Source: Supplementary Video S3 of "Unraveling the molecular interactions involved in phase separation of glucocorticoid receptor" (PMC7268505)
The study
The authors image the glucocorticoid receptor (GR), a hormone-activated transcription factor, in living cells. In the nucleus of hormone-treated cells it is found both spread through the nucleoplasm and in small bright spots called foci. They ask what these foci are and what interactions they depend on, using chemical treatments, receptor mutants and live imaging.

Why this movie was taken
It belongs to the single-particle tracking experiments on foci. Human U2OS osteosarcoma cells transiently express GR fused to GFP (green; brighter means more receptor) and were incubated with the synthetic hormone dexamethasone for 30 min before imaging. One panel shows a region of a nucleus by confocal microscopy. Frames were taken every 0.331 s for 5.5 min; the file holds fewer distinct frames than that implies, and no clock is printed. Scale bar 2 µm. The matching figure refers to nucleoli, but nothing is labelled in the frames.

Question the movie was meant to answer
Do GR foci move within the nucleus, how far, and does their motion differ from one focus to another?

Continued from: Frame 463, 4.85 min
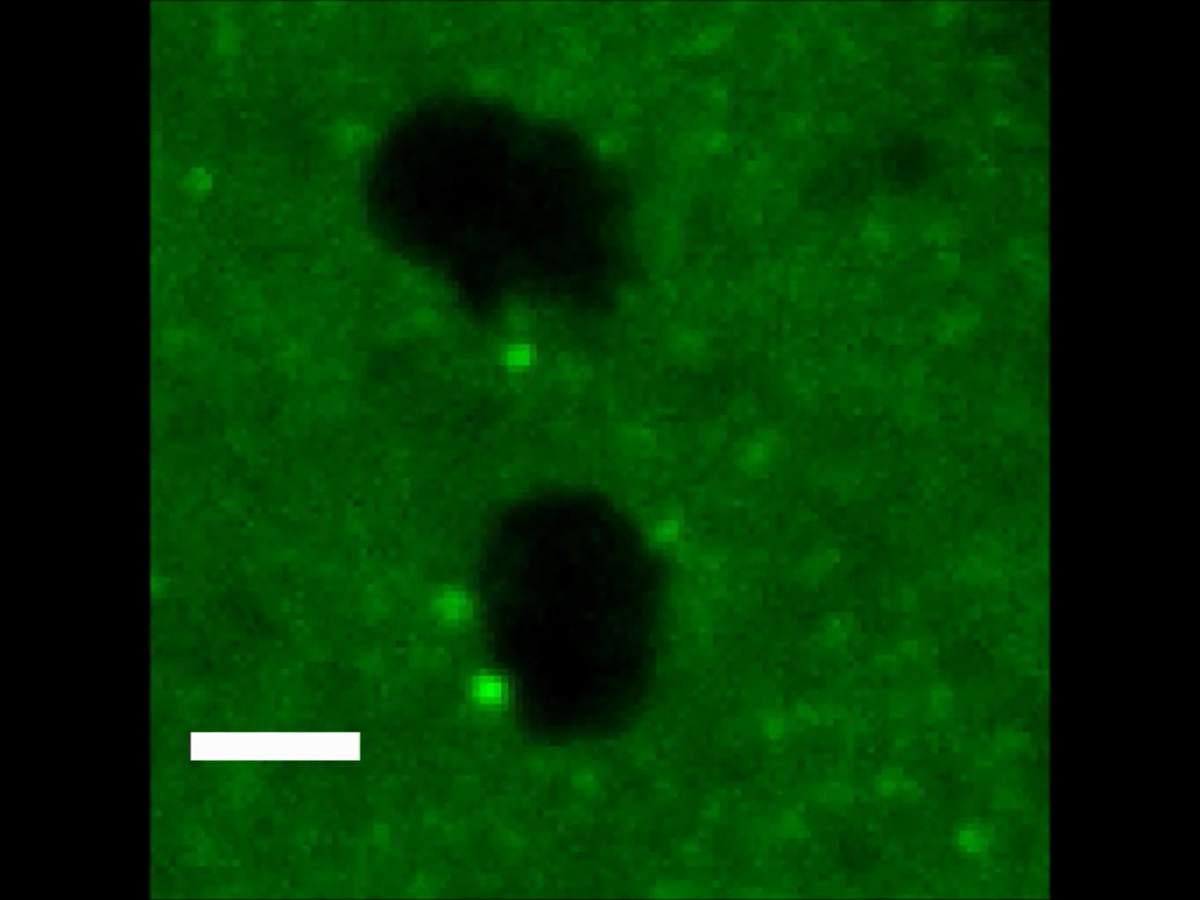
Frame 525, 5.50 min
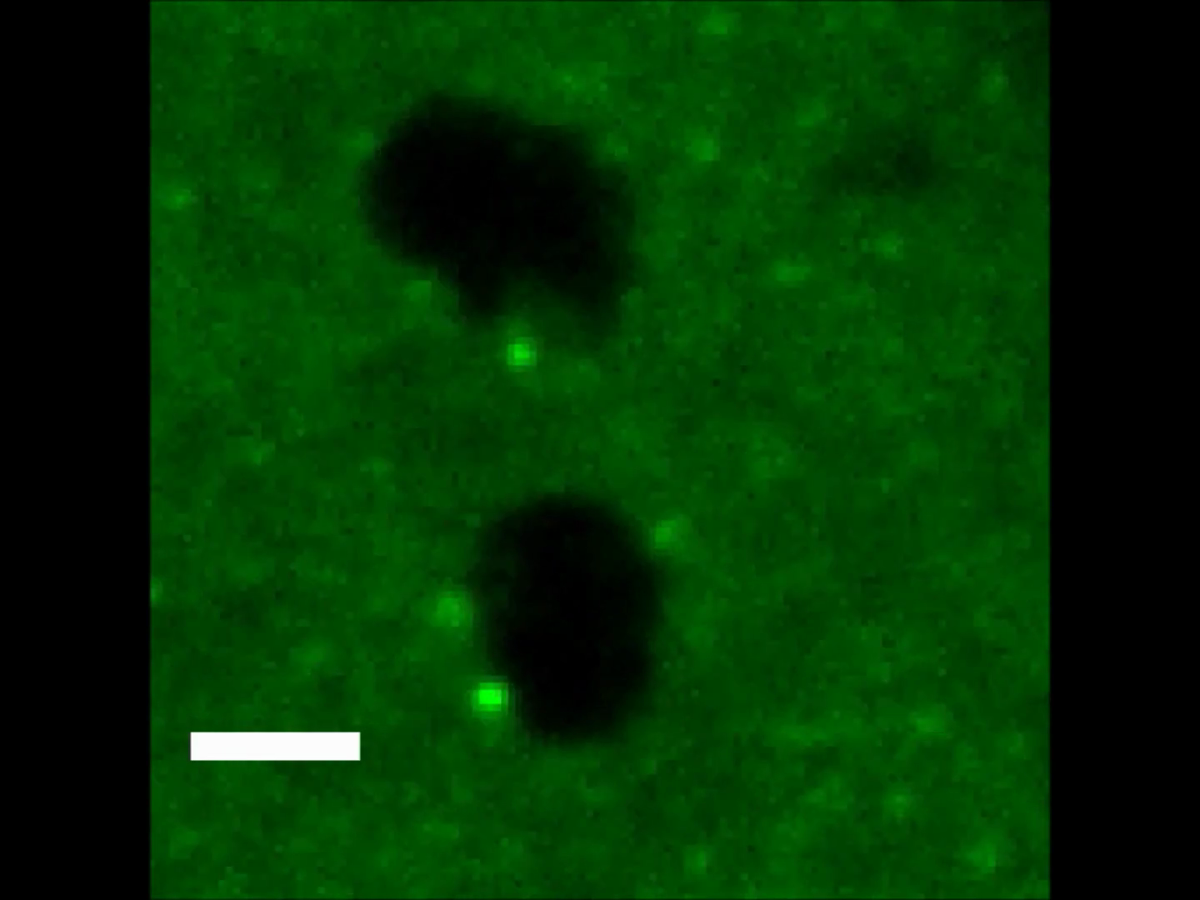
GR foci end the movie with the same split in mobility. The three large perinucleolar foci stay confined: each ends less than about 0.1 µm from where it began the interval, and the pair moves roughly with the lower nucleolus, which fits continued tethering to nearby chromatin. The small focus beside the upper nucleolus stays near one place until about 5.07 min, then travels 0.3–0.4 µm over some ten to fifteen seconds, mainly between 5.12 and 5.28 min, and remains close to its new site. It stays visible through intermediate positions, so this is one moving object rather than one focus replacing another. A pause followed by a quick run resembles escape from one confined zone to another, although chromatin carrying the focus could have shifted. The low nucleoplasmic focus instead creeps about 0.25 µm in smaller steps, growing dimmer.

Between the nucleolar levels, the focus seen at 4.85 min fades by about 5.0 min, then reappears faintly within about 0.2 µm of the same site and wavers there, through either receptor gathering again or movement in and out of the plane.

The weakened large focus is still only about twice as bright as the nucleoplasm after more than 1.5 min, and hardly broader than before its fall. Lasting receptor loss fits, but a sustained axial shift is not excluded.

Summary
Dexamethasone-bound GR enters the nucleus, where, from other work, it binds chromatin for seconds at a time [PMC5482060] and recruits coregulators. In this U2OS nucleus it fills the nucleoplasm, is excluded from two compartments that are probably nucleoli, and gathers into foci. Three large foci border the nucleoli from 0.00 to 5.50 min. Each ends within about 0.2 µm of its start, and most of that for the lower pair follows a slow 0.2 µm drift of the lower nucleolus, so a tether to neighbouring chromatin is likely. Smaller nucleoplasmic foci wander further, and fade or emerge throughout. A focus across the lower nucleolus, present from the start, brightens and tightens in pulses (about 1.88 and 2.77 min) at nearly one site. Near 3.8 min one of the large pair loses signal within seconds and stays weaker, apart from a brief rise near 4.5 min. The nucleoplasm loses about half its signal over the movie, probably from bleaching, and the large foci sit at the display ceiling for at least the first three minutes, so their receptor content can be followed only late.

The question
GR foci do move, over short distances, and their motion differs within one nucleus. Measured against the lower nucleolus, each of the pair strays only about 0.04 µm in half a minute and about 0.05 µm in two minutes, which is confined motion. The notch focus strays about 0.09 µm in half a minute and does not follow its own nucleolus. The low nucleoplasmic focus, followed without a break, strays about 0.13 µm in half a minute and keeps spreading almost as free diffusion would, at roughly 0.0002 µm² per second, to end about 0.6 µm from its start. Weaker foci on the nucleolar edges, including the pulsing one, are also confined although they are dimmer than the low focus, so location beside a nucleolus may matter more than size. The movie answers the question for these few foci in one nucleus. A held opening picture, an uncertain clock, one optical plane and poor localisation of faint foci limit the rates.

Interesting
A large focus loses signal yet keeps its place, and the pair stays 1.06–1.19 µm apart throughout and never fuses, although a companion movie shows that two GR foci can. Position may therefore be set by chromatin rather than by receptor content. I am fairly sure of the fall, since the notch focus does not share it, but less sure that GR left, because an axial shift could mimic it and the brightness of the two foci later wavers together. Fast z-stacks with a second chromatin label would separate these.

The focus across the lower nucleolus becomes diffuse and compact again at one site, which could be a preferred assembly site. Other work finds GR both in bodies rich in the coregulator NCoA-2 and in DNA-dependent foci [PMC5524710], and nothing here tells which kind this is. Confidence is moderate to low, because axial motion fits too. Three-dimensional imaging, with FRAP and a tagged nearby locus, would test it.

Some small foci pause and then move quickly. One beside the upper nucleolus runs 0.3–0.4 µm in ten to fifteen seconds near 5.2 min and is visible along the way, perhaps slipping between chromatin pockets or riding on moving chromatin. Another apparent 0.4 µm step near 1.9 min includes a gap and could be one focus replacing another. Confidence in the movement of the first is good, in its cause low. Tracking foci together with labelled chromatin, and comparing a DNA-binding-deficient GR mutant, would show whether the runs depend on chromatin.

